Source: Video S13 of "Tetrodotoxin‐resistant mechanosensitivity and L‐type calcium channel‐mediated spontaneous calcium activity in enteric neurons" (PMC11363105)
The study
The authors image calcium in the nervous system of fetal, newborn and adult mouse gut kept alive ex vivo. They use drugs to ask which channels spontaneous activity and responses to mechanical stimulation depend on.

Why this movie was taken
It belongs to the adult part of the work. A piece of adult colon is pinched twice in the presence of tetrodotoxin (TTX, 1 µM), which blocks voltage-gated sodium channels; a companion movie is without TTX. The pinched region is a few millimetres from the imaged field. The calcium sensor GCaMP6f (greyscale, brighter when calcium rises) is expressed in neural crest derivatives (neurons, glia, progenitors); in some animals of this cross it is also found in smooth muscle. Single panel, spinning disk confocal, ×10 objective, acquired at 2 Hz. The muscle is not paralysed, so tissue may move. The printed clock runs from 00:00 to 00:29, read as min:s. Pinch times are not labelled in the two frames seen. Scale bar 100 µm.

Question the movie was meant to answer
With TTX present, does calcium signal in the adult colon change when the gut is pinched, and if so where and when?

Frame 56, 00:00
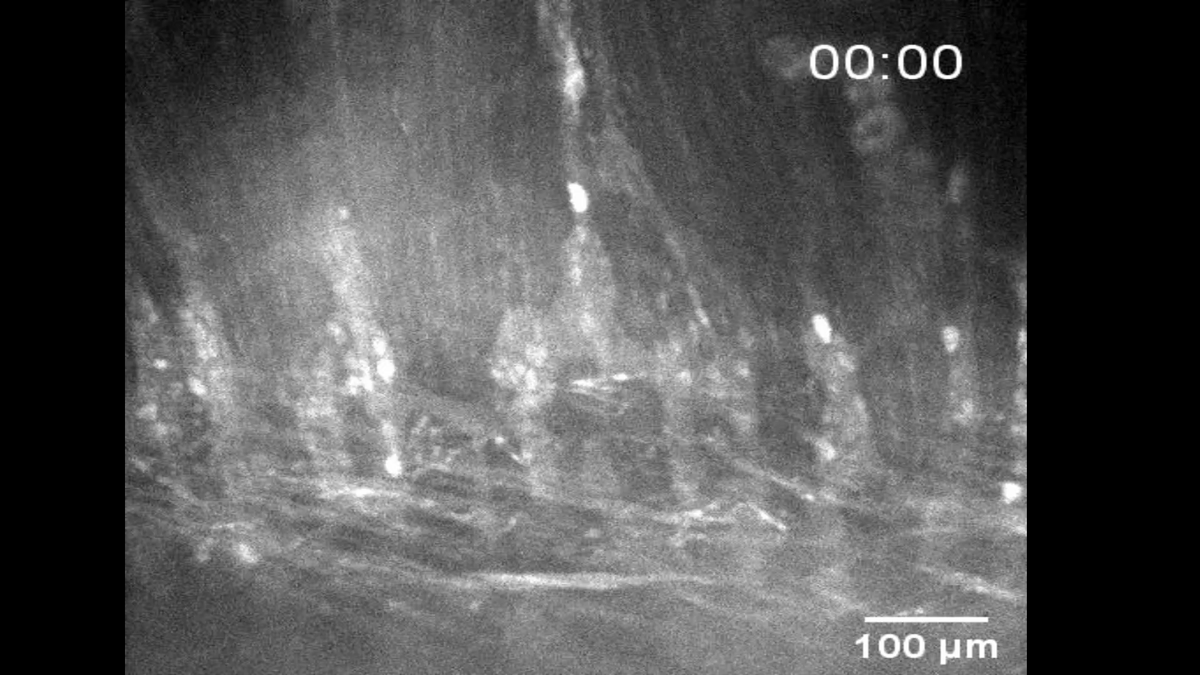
The wall of the adult colon contains the myenteric plexus, a network of neurons and glia lying between the circular and longitudinal muscle layers. Normally, stretch or pinch excites mechanosensitive neurons, whose sodium-driven action potentials open calcium channels and travel along axons to other neurons and to the muscle, causing contraction or relaxation. TTX should stop most of that conduction. Because the pinch lands a few millimetres away, a response here would need TTX-resistant excitability, spread through muscle or glia, or mechanical pull on the tissue itself.

The ganglia appear as elongated columns of clustered cell bodies, roughly parallel to faint striations that are probably circular muscle, as is typical of mouse colon. Slender processes crossing their lower ends could be nerve fibres or longitudinal muscle cells; shape alone does not decide, since some animals of this cross also express GCaMP6f in muscle. A few somata stand out against dimmer neighbours, which may reflect higher resting calcium, ongoing activity or stronger sensor expression. A few rounded cells beyond the columns show dark centres, consistent with sensor excluded from nuclei.

This frame gives a starting level only: one time point cannot show whether any cell is firing, and nothing yet marks a pinch.

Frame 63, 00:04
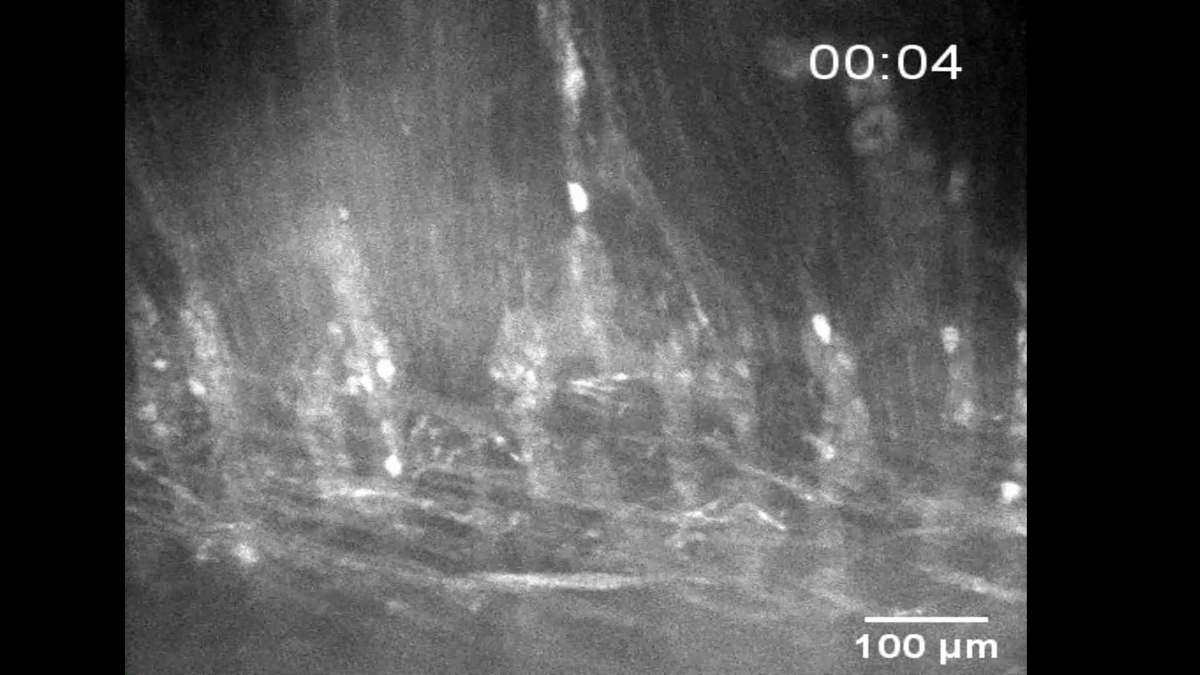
The plexus and the surrounding muscle stay quiet over these four seconds: no ganglion cell flashes, no calcium wave crosses the muscle or the slender processes, and the ganglia hold their positions to within about a micrometre, so the wall is not visibly contracting or being pulled. The ganglia and muscle do lose about 2–3% of their brightness together and smoothly, which fits bleaching of the sensor better than a shared fall in calcium.

The somata that stood out at the start remain almost equally bright, though they are close to saturation. GCaMP6f signals from short bursts of spikes usually decay within about a second or so, so a brief burst caught by chance in the first frame is now unlikely. Strong sensor expression or persistently raised calcium, as in a stressed cell, fits better, though steady brightness cannot separate these.

The quiet is consistent with TTX suppressing spike-driven activity, but does not prove it, because enteric neurons can also rest silently for seconds and small single-spike transients could be missed at 2 Hz. With no sign of a pinch yet, this is best treated as baseline.

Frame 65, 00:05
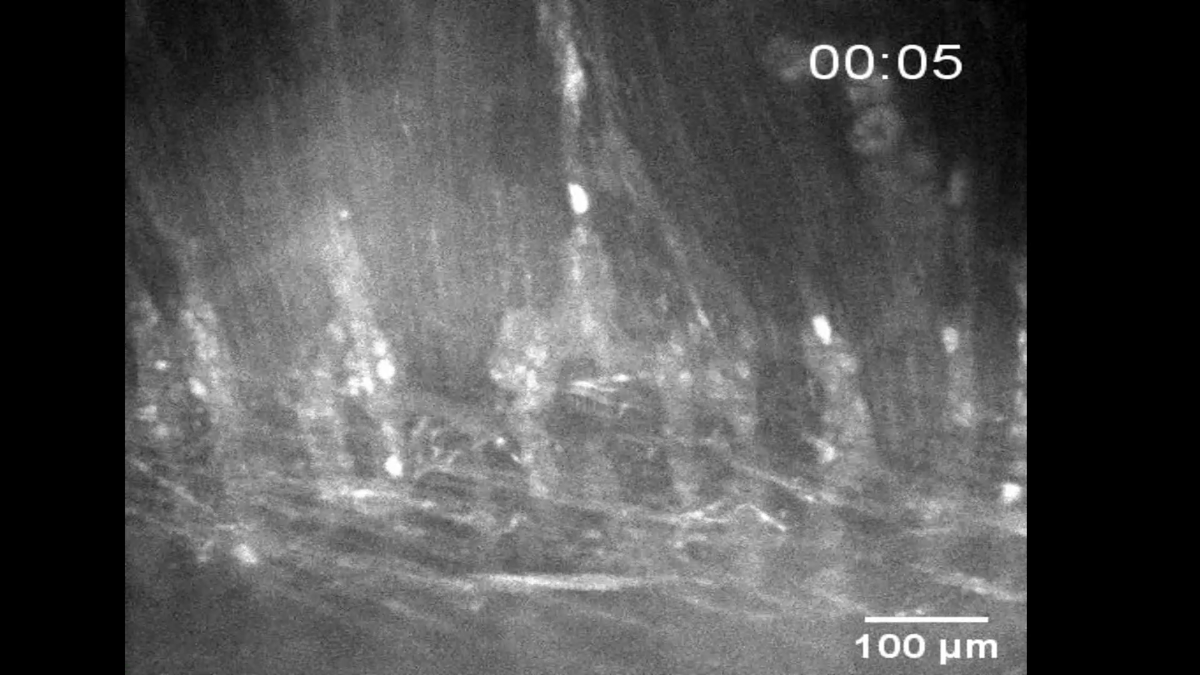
The plexus and muscle remain at rest through this further second: no soma shows a calcium rise that stands clear of flicker, and no wave passes along the ganglia or the slender processes beneath them. The somata that were already bright keep their level. Slightly crisper cell outlines in the central ganglion, with shifts of no more than a micrometre or two, probably reflect a small change in focus or tissue position rather than calcium entry, because neighbouring structures change in the same way and no single cell stands out.

Smooth muscle contraction would be expected to draw the ganglia closer together or bend the fibres, and neither happens, so the wall shows no sign of a distant pinch pulling on it. If a pinch has already begun, its effect has not reached this field. Otherwise this simply extends the baseline, and the silence still cannot be credited to TTX.

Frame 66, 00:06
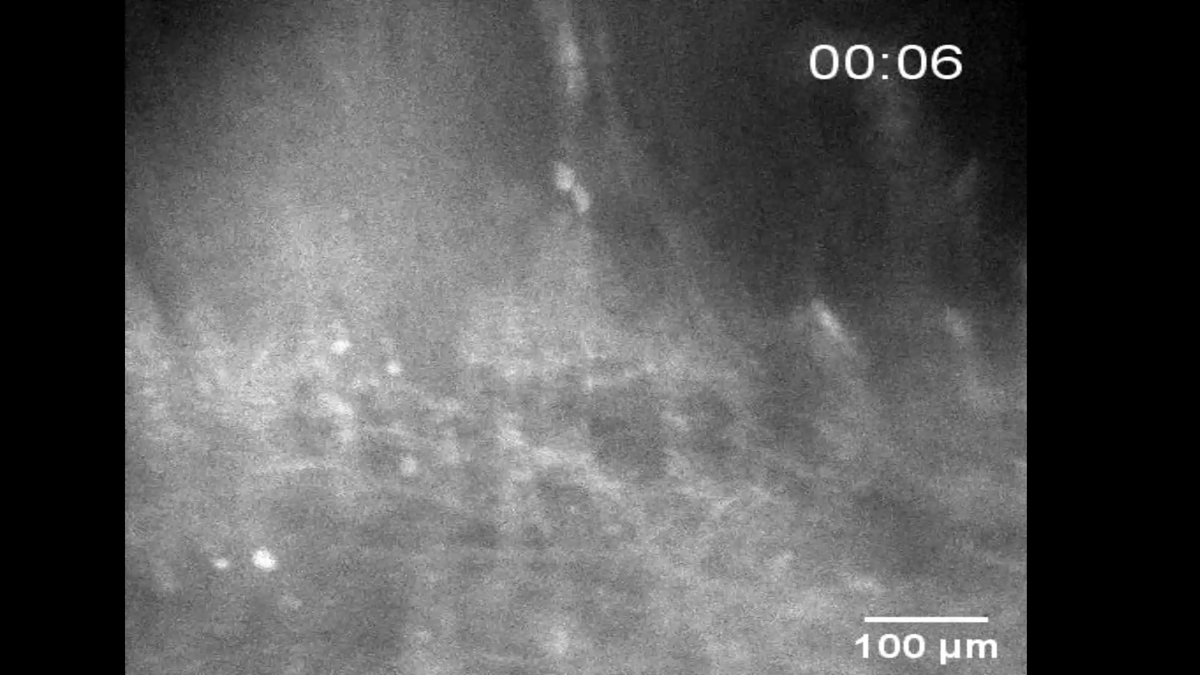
The wall of the colon is abruptly displaced and partly carried out of the focal plane, so the calm baseline ends here. Within about a second the ganglia blur, the slender processes beneath them disappear and the right-hand bright somata smear into streaks. A jolt this quick and widespread is what the first pinch, pulling on the wall from a few millimetres away, would probably produce. A muscle contraction, possible under TTX because smooth muscle does not need neuronal sodium spikes, could also move the tissue.

Calcium cannot be judged fairly here. A bright soma below the left ganglia and its smaller companion seem to have moved together by roughly 10–20 µm and look sharper, so their apparent gain is probably refocusing. The broader brightening of the lower wall may be out-of-focus light from ganglia and muscle, but an early calcium rise in muscle is not excluded. Only signals that persist once focus returns would count as a TTX-resistant response.

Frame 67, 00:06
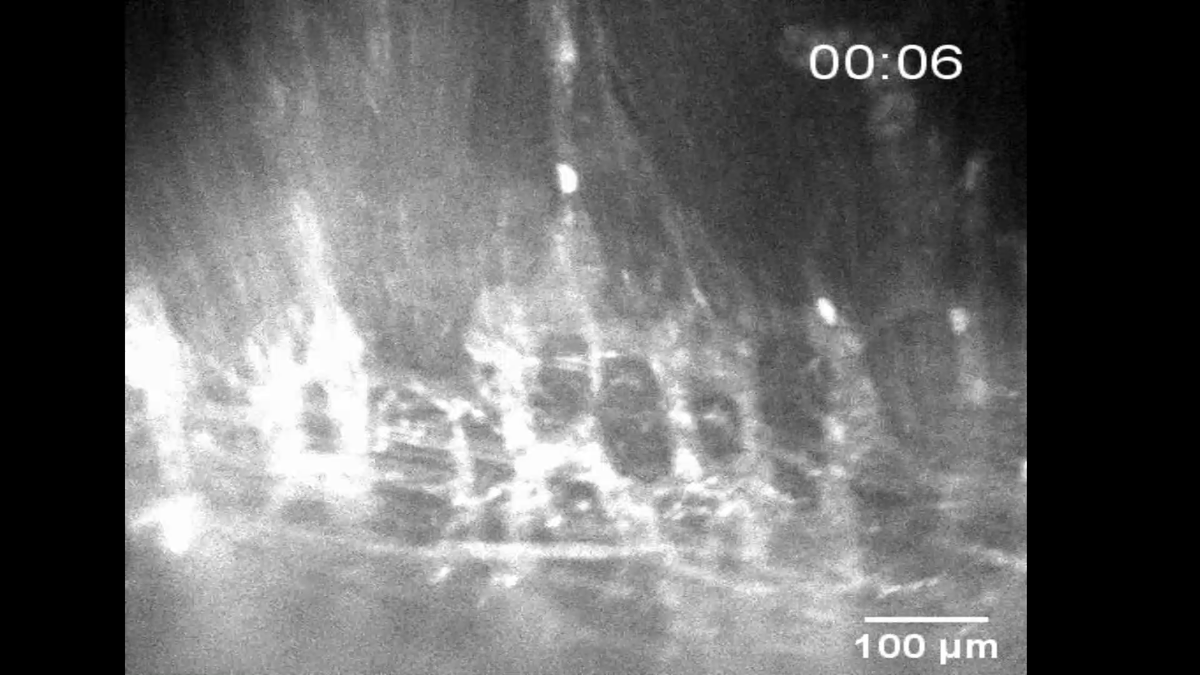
The myenteric plexus now shows a strong calcium rise despite TTX. Focus has largely returned within about half a second, and the left and central ganglia and the strands joining them shine far above their focused baseline, while the right-hand ganglion hardly changes. The left-hand ganglia are saturated, whereas the previously bright isolated somata mainly regain sharp outlines. Refocusing alone would restore the dim ganglia, so GCaMP6f is probably reporting real calcium entry or release. The haze in the last frame may have hidden its onset.

The wall has also been carried from its resting place: about 25–30 µm at the left-hand ganglia, about 20 µm in the centre and 13–18 µm at the right. The calcium rise is graded in the same order, which suits direct stretch of local cells, although cells nearer the pinch would also receive more signal by any route. TTX-resistant sodium or calcium channels could still conduct some of it; 2 Hz sampling reveals no order of spread. Glial waves in other preparations travel too slowly to cross millimetres this fast.

Neurons and glia cannot be separated within the glowing meshwork. The striated muscle between ganglia brightens only slightly, which argues against a general muscle response; the transverse processes below remain ambiguous.

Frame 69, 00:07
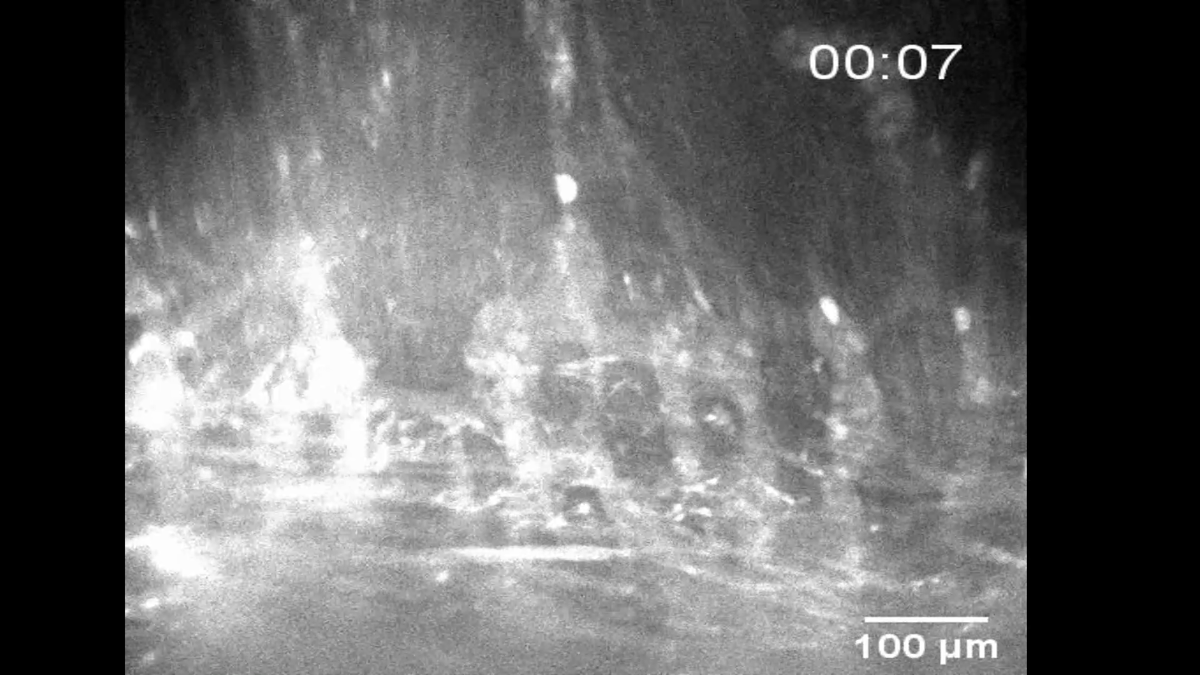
The central plexus is already beginning to recover from its first response: within about a second, the lower meshwork between the central ganglia loses roughly a fifth of its calcium signal gain, and the connecting strands dim too. The isolated bright somata stay sharp, so defocus is unlikely to explain all of it, and the start of calcium clearance fits better. Most of the gain remains, so the fall is slower than GCaMP6f alone would impose. The left-hand ganglia stay saturated, either because they rose further or because their entry is lasting longer.

The wall partly recoils, and unevenly. The left-hand ganglia slide about 15–20 µm back toward the transverse processes, reversing much of the jolt along that axis, the central soma returns about 8 µm, and the right-hand side barely shifts. The left side remains displaced sideways. Elastic recoil, as the pull eases, is the simplest reading; muscle contraction, which TTX does not directly block, could contribute.

Small spindle-like profiles and transverse strands become clearer on the left. They could be muscle, glia or nerve fibres newly responding, but tissue shifting into focus is equally plausible.

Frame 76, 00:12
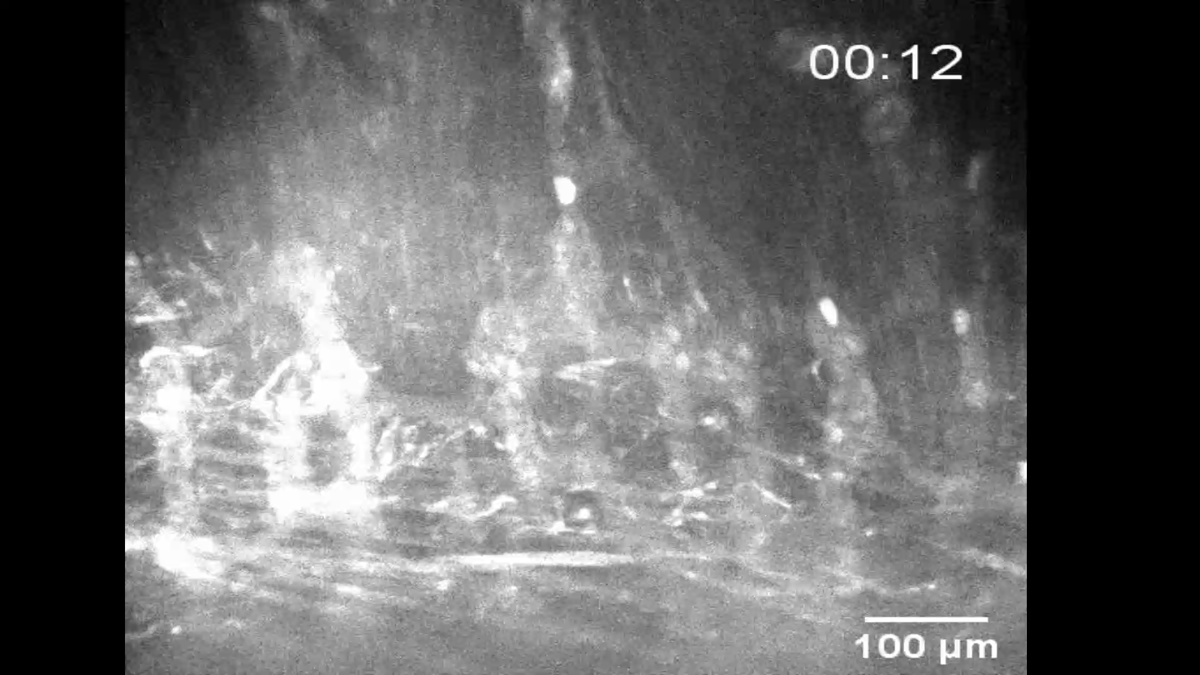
The left-hand ganglia hold high calcium through about five seconds after the first response, while the lower central meshwork drops further and has lost roughly half of its gain. GCaMP6f itself would fade within a second or two of a brief burst, so lasting brightness on the left implies continuing calcium entry or release, slow clearance, or a longer-lasting glial signal. Saturation could hide a partial decline, and sensor-rich tissue newly brought into focus may contribute.

The wall creeps only about 2–5 µm, mostly back toward its resting place, with no new jolt and no sign of a second pinch. It remains 12–28 µm from where it began, so the pinch may still be held, or stretched tissue and shortened muscle are recovering slowly.

Spindle-like cells and fine processes at the left edge become bright and sharp around 00:08–00:09, then dim over the next few seconds while the ganglion beneath them stays sharp. Refocusing probably revealed them, but a calcium rise that then decays is also possible. Below the right-hand ganglia one end of a slender fibre brightens for a single frame near 00:09. No calcium wave travels into the central or right-hand plexus, so the lasting ganglionic response stays local.

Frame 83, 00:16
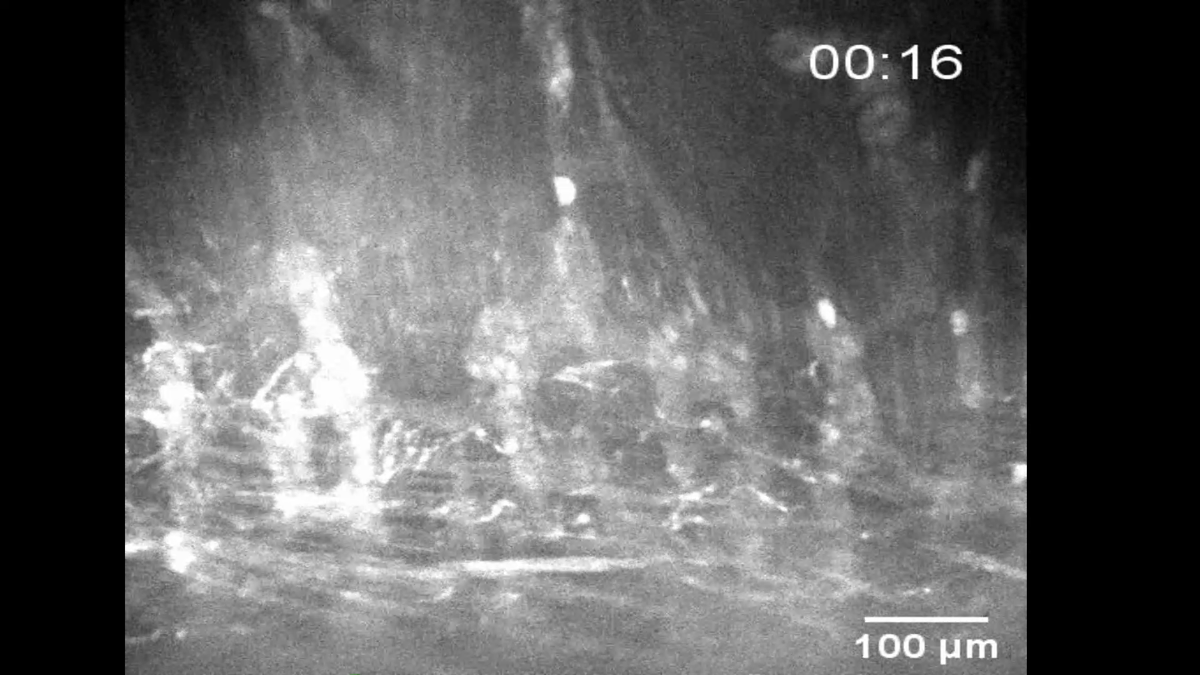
The left-hand ganglia are now slowly recovering, while a single slender fibre in the muscle fires a calcium transient of its own. Around 00:12–00:13, below the right-hand ganglia, one stretch of this fibre lights up and the brightening moves some 20 µm along it in about a second, then vanishes. The tissue beside it stays dim and still, so this is activity within one cell or process, persisting under TTX. A muscle cell, glial process or nerve fibre could each do this; shape does not decide. Its slowness does not suit a conducted spike and fits a local calcium wave, perhaps fed by internal stores.

Over the same four seconds the calcium signal of the left-hand ganglia eases down but stays well above baseline about ten seconds after the first response. The glow around the paired strands and their lower bridge contracts, and the bright patch beside the transverse processes shrinks to a compact cluster. A decline this slow is limited by the cells rather than by GCaMP6f. Lingering entry, store release or glial signalling could each sustain it.

No new jolt appears, so there is no sign of a second pinch. The wall continues to creep back by a few micrometres but stays displaced.

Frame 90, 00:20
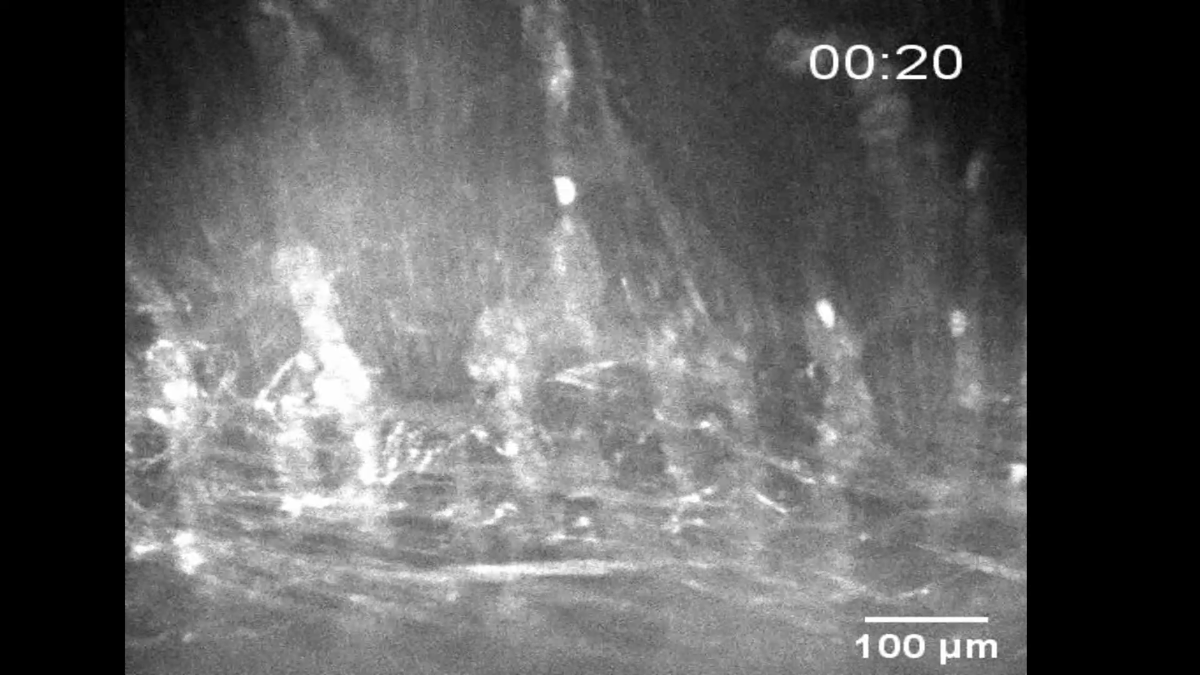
The left-hand ganglia keep recovering, and the slender fibre below the right-hand ganglia is active again. Its near end brightens alone around 00:16–00:17, then its far stretch follows separately around 00:18–00:19, each for about two frames. Different stretches of one fibre therefore raise calcium independently, seconds apart, while the neighbouring thick fibre stays steady. Repeated local transients like these cannot be leftovers of the first rise and do not need TTX-sensitive spikes, although this fibre was not clearly in view before the jolt, so they may be ordinary spontaneous activity rather than a response to the pinch.

In the ganglia calcium falls smoothly over these four seconds, still without returning to baseline about fourteen seconds after the first response. The two lower strands and the bridge joining them dim the most, while the thick ganglionic core above stays near saturation, so its true fall is hidden. The strands may clear calcium sooner because they rose less or consist of thinner processes; the core may simply hold more sensor-rich cell bodies stacked in depth.

The central ganglia fade only slightly. With the wall moving only a few micrometres, defocus is unlikely to explain most of the loss. No jolt marks a second pinch.

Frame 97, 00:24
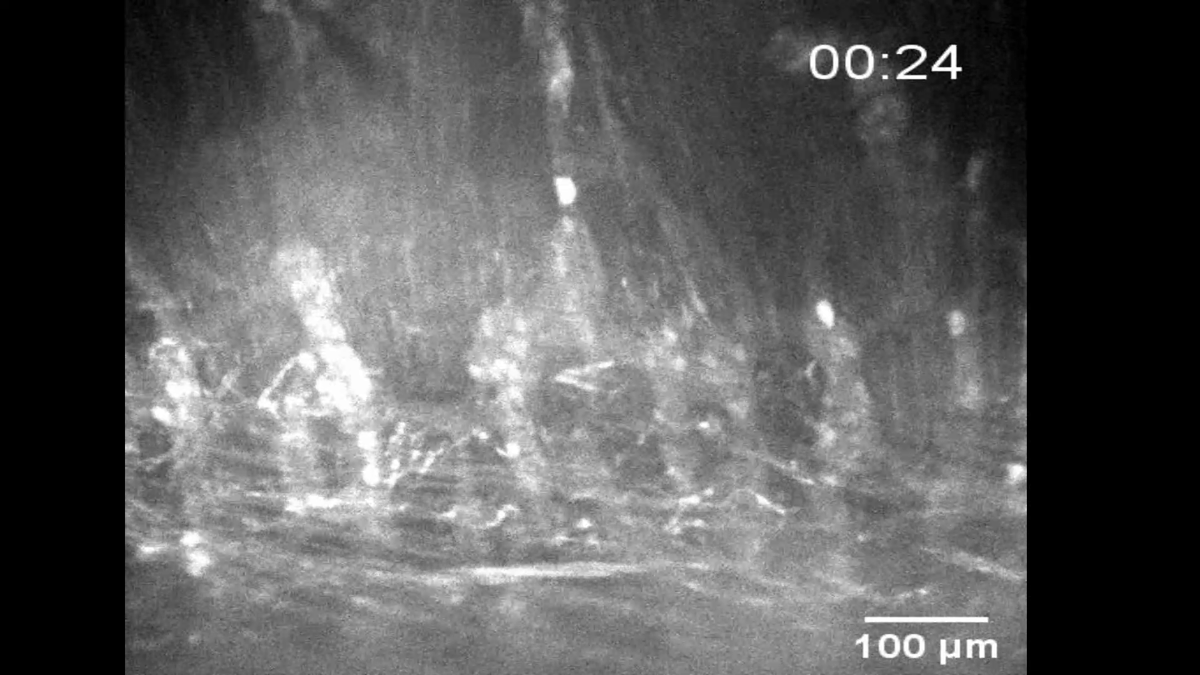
The left-hand ganglia continue their slow recovery, and their thick core begins to emerge from saturation. About eighteen seconds after the first response, the core separates into rounded, cell-sized bodies. One lower strand resolves into a few bright cells linked by dimmer tissue. Some cells therefore stay brighter than their neighbours, through slower calcium clearance, a larger initial rise or simply more sensor. Rounded shape suggests neuronal somata, but glia may be mixed in.

The strands and far-left ganglion lose 4–8% over these four seconds, faster than the drift before the jolt, so slow calcium clearance remains the best reading there. The core loses only about 2%, which is close to that earlier drift, so part of its fade may be bleaching.

No ganglion cell flashes. Below the right-hand ganglia, however, the near end of the slender fibre brightens for a third time, around 00:21–00:22, again without its far stretch. Irregular intervals of about five to eight seconds and separate sites suit self-generated local calcium release better than commands arriving along a nerve, though the cell type stays unknown.

The central ganglia change little, and the wall creeps another micrometre or two toward its resting place. No jolt marks a second pinch.

